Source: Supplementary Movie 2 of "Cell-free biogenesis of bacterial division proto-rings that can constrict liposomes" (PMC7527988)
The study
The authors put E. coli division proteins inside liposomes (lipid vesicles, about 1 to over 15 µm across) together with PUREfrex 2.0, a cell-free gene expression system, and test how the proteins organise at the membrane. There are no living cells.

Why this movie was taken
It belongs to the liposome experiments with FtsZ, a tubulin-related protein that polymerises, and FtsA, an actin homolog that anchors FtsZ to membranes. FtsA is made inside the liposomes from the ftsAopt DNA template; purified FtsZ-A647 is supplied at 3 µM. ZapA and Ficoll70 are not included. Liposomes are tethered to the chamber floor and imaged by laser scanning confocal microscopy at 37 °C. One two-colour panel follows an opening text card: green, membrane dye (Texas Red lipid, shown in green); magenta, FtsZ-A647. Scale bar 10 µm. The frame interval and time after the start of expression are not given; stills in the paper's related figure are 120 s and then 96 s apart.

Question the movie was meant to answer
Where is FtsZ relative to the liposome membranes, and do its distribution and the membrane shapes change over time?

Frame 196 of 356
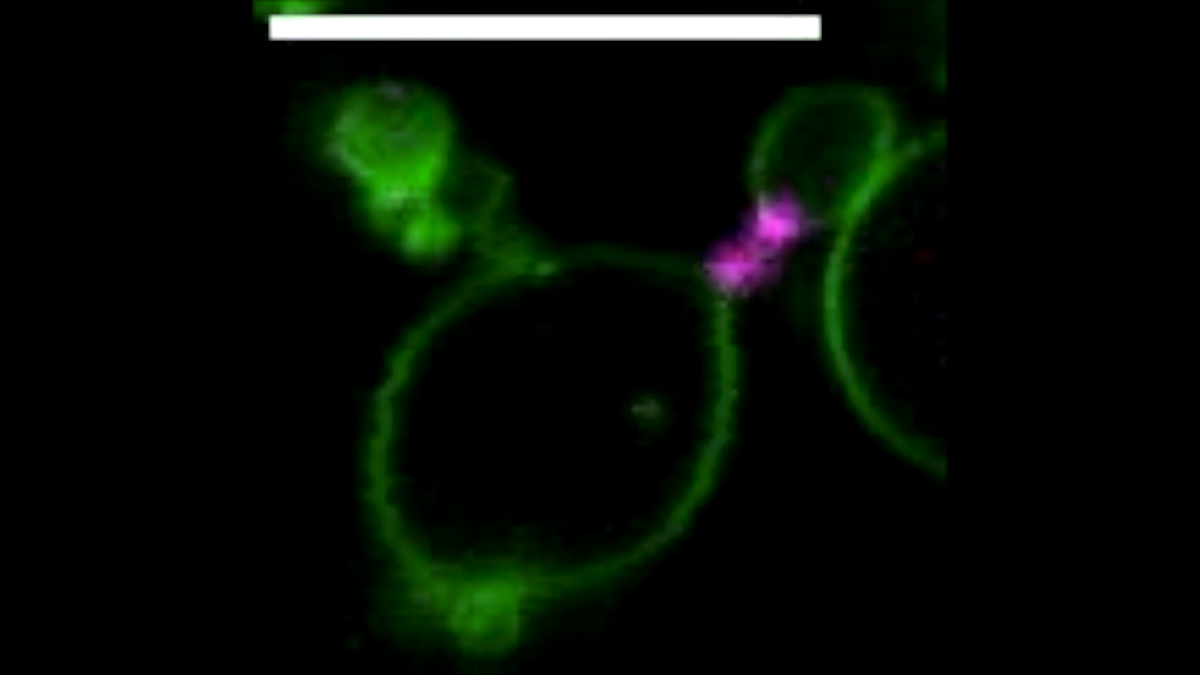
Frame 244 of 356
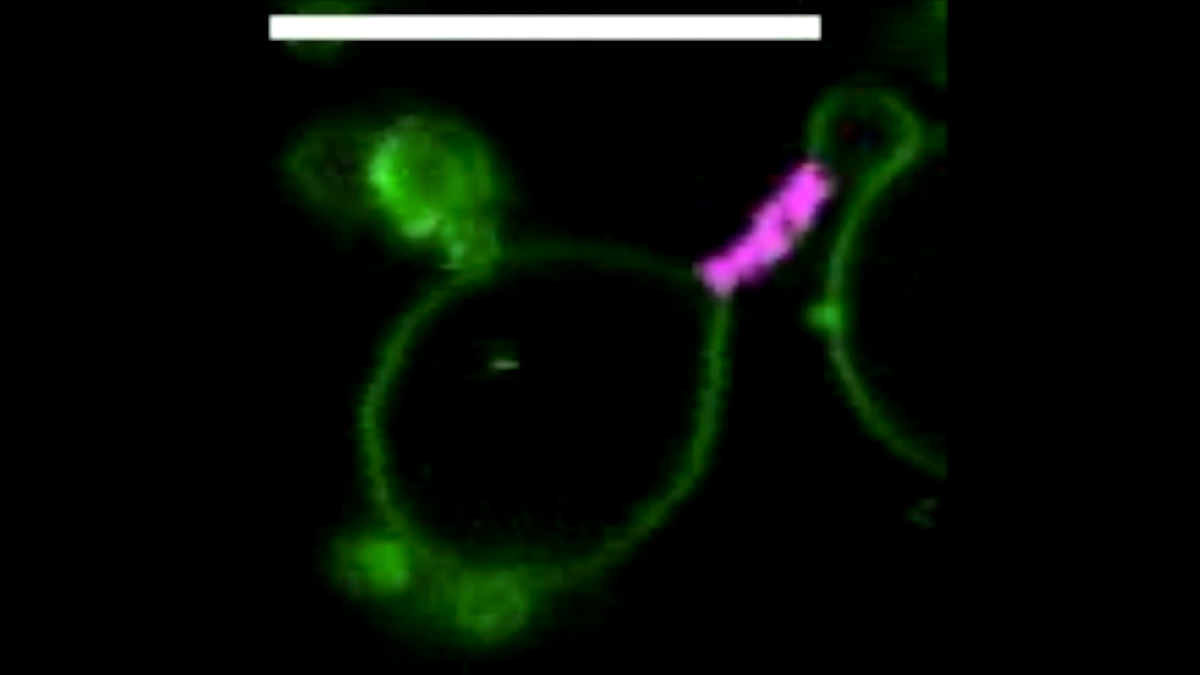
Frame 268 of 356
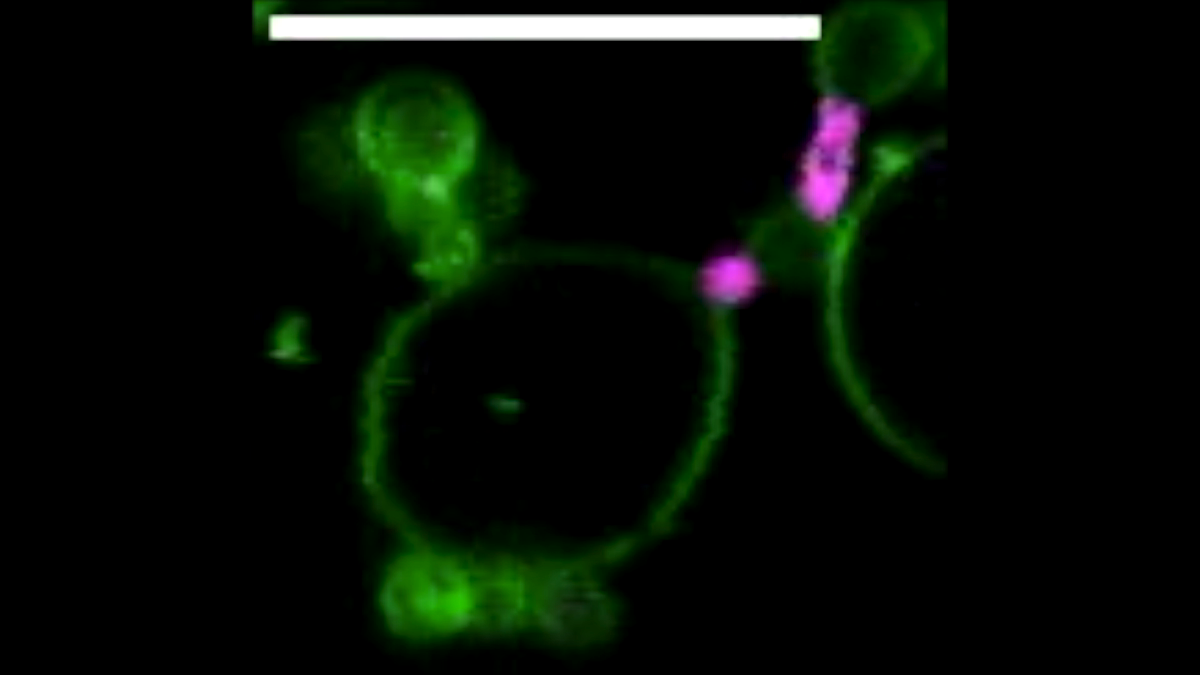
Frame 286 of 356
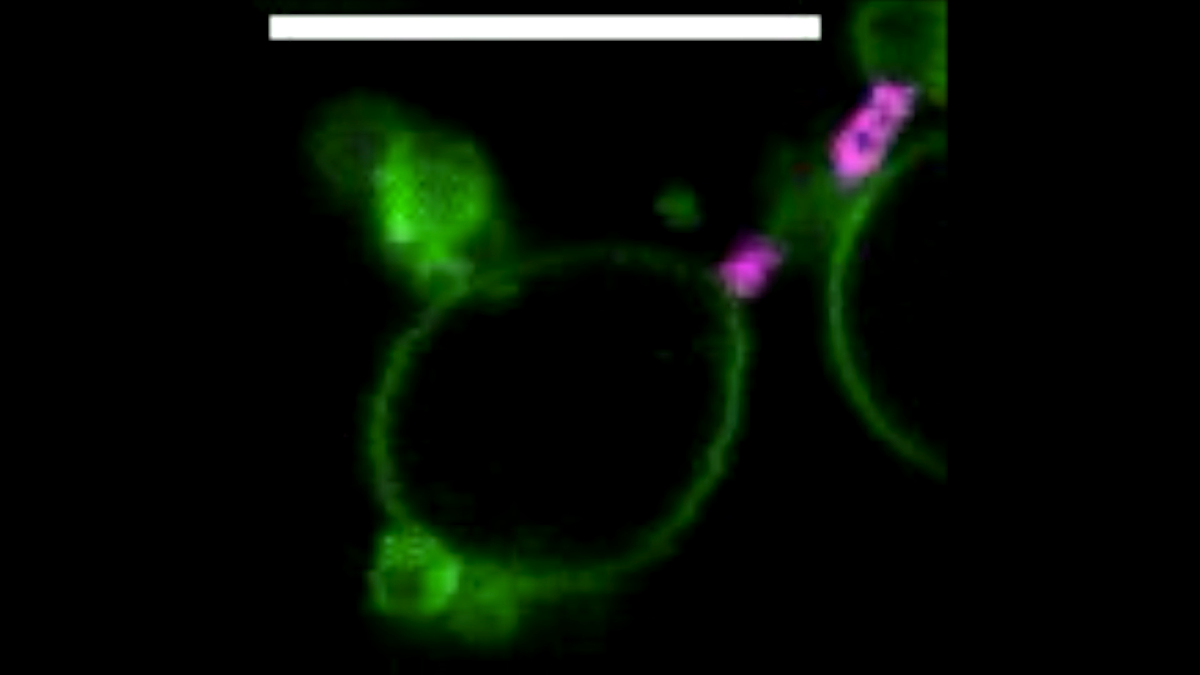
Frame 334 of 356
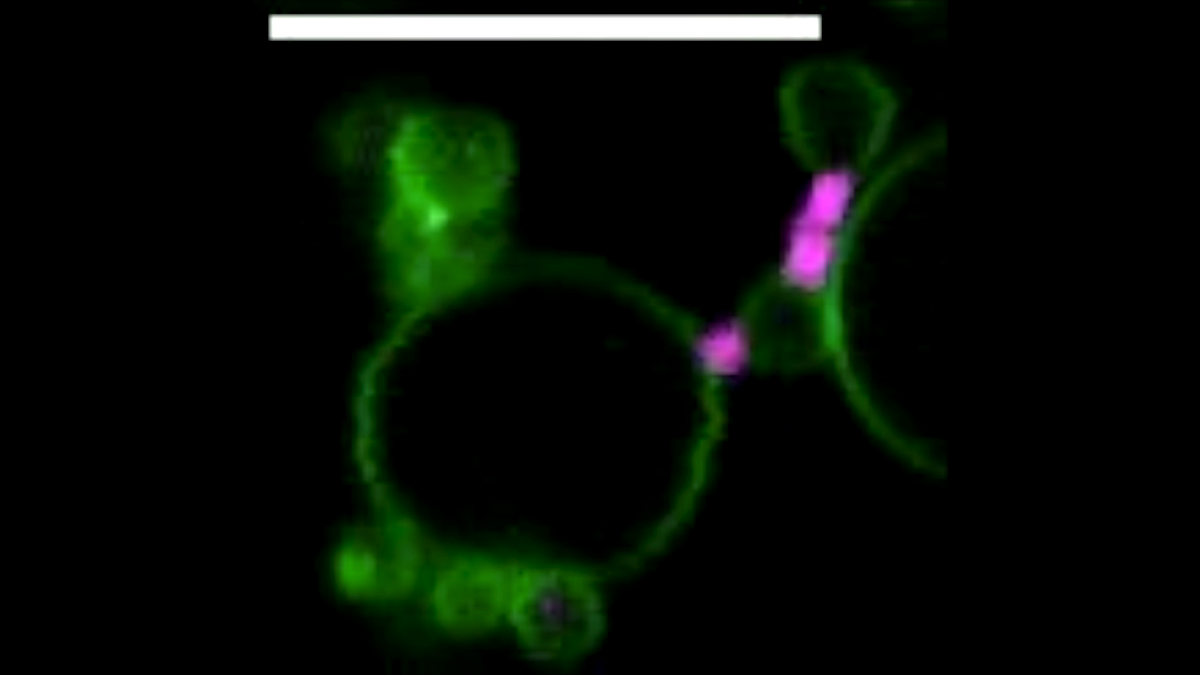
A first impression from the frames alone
A nearly continuous FtsZ rod parts in one step, leaving an FtsZ-poor compartment between two foci. Seen: the rod is unbroken at frame 251. At frame 261 a dim inner focus and a longer outer assembly lie on either side of a dye-bearing body, which is a rimmed vesicle by frame 334. The two foci never rejoin. FtsZ signal is largely recovered after a transient dip. Inference: the coated tube may become unstable and pearl, with FtsZ withdrawing from the swelling to the curved necks, rather than constricting smoothly. The authors also describe splitting with blebs between necks. What is unexplained is the abruptness, and whether FtsZ retreat or membrane swelling comes first.

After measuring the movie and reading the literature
FtsZ sleeve splits around a membrane bulge
In one liposome, a sleeve of the bacterial division protein FtsZ on a thin membrane neck separates, between one image and the next, into two pieces with an FtsZ-poor membrane bulge between them, an event the authors already show and describe; what drives it cannot be told from this movie.

The mechanism cannot be tested here: there is one event in one liposome, one optical plane, no image during the split and no secure clock.

What is seen is real. A large liposome is joined to a small bud by a narrow membrane neck lined with FtsZ. The movie is 45 images, each held for six frames. FtsZ is a single object in 9 of 9 images from 204 to 252, at every threshold tried. At 258 it is two, 1.5 µm apart, with FtsZ at the display floor between them. Two pieces are measured in 15 of the 17 remaining images and visible by eye in the other two. Membrane dye fills the gap at once, and a rim shows at 336, 348 and 354. Neighbouring vesicles change no more at this step than at others, so a splice or field-wide jump is unlikely.

How it happens is open. The first reader proposed that FtsZ retreats from a swelling to the necks. I first read the opposite, ring stacks pushed apart, because the pieces sum to the rod's length (3.43 against 3.42 µm). That match depends on the threshold: at 120 and above the sum falls, and removing blur halves the average (2.24 to 1.15 µm), probably an overcorrection. The span does grow, 3.0 to 4.7 µm. The inner focus brightens over five images, as retreat would predict, but later dims, as focus drift would also give. FtsZ signal averages lower after the split (1.46 against 1.74), within the range of single-plane variation. Neither account is excluded, and which came first lies within one step.

A separate vesicle entering the gap is the main rival. Hazy bodies as bright as the later bulge lay near this site at 156-192, but the bulge later stays between the foci. Only a z-stack could settle it.

The abruptness is uncertain. Figure 3e shows this same event; by eye its rows match frames 90, 252 and 270. The caption allots 120 s and 96 s to 27 and 3 movie steps, so caption and movie cannot share one uniform clock.

The event is in the paper: the caption says a ring-forming cluster can split, inducing multiple necks separated by blebbing vesicles, and the text reports growing vesicles and rings diffusing along the tube. A related separation into narrow coated and wide bare tube is known for an I-BAR protein (PMC4634128); FtsZ on pulled tubes coils (PMC8175707). The other movie has only flat bilayers. Little is left as new, and interest is low.

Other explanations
1. A separate out-of-focus vesicle moves or tilts into the gap (about 15-20%). For: hazy green bodies near the site at 156-192 (up to 46 units, as bright as the later bulge); an equally abrupt rod-length change at 198-204 (2.3 to 3.3 µm) looks like tilt. Against: haze was low beside the rod at 222-252, and the bulge stays between the two foci afterwards.
Given that it is a true split, two ways it could happen, not separable here:
2. FtsZ withdraws from the swelling to the necks (pearling with redistribution; the first reader's idea; about 40%). For: inner focus brightens 0.20, 0.33, 0.46, 0.52, 0.63; blur-corrected coat length halves. Against: the inner focus later falls back to 0.25-0.46, so the brightening may be focus; the outer piece does not clearly brighten; blur subtraction overcorrects because tube width is real.
3. Two ring stacks already present are moved apart by bare membrane (about 40%). For: span grows; outline length and area at threshold 60 are unchanged at the split; the rod is beaded and the paper marks two sites on it. Against: the match fails at higher thresholds and after blur correction.
4. Focus or bleaching alone (below 5%): the gap persists in 17 of 17 images and neighbours are unchanged.
5. Abruptness due to a skipped interval. The caption gives 120 s and 96 s between rows that I match by eye to frames 90, 252 and 270, i.e. 27 steps and 3 steps. Neighbour decorrelation gives no sign of a long gap but cannot exclude one.

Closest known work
Nearest: PMC7527988 (source, opened): the same event, shown and captioned. Left over: only that the parting takes one movie step and the gap and span sizes.
PMC4634128 (passages opened): I-BAR protein IRSp53 encapsulated in vesicles separates along a tube at low tension into a protein-rich narrow part and a nearly bare wider part, already present at first imaging about 1 min after a tension change. Same: inner-leaflet coat, narrow coated and wide bare membrane. Differs: other protein, pulled tubes, no discrete bleb in the passages read.
PMC8175707 (passages opened): FtsZ-YFP-mts, or FtsZ with ZipA, on pulled lipid tubes forms compressing springs. Same: FtsZ on tubes. Differs: pulled tubes, coiling, no split around a bare bleb in the passages read.
PMC9569390 (passages opened): FtsZ-FtsA rings with Min constrict vesicles; no tube splitting in the passages read.
PMC4383033 (passages opened): cryo-EM of FtsA-FtsZ rings at liposome constrictions; static.
PMC6823393 (passages opened): FtsA-FtsZ on planar bilayers and Min-driven liposome deformation.

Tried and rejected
Conserved coat length (a sleeve breaking like a rigid rod): I first took this from one threshold; it fails at higher thresholds and after blur correction, so it is withdrawn. FtsZ loss or full recovery: not established, within single-plane variation though lower on average. A first axial profile was contaminated by the scale bar and discarded; redone with the bar masked. Dating the bulge before the split: not possible, the rod mask covers most of that place in most earlier images. Frame interval from Fig. 3e: caption times and step counts disagree. Searches on FtsZ tube pearling, ring sliding and splitting gave no nearer paper; work outside open PubMed Central was not searched.

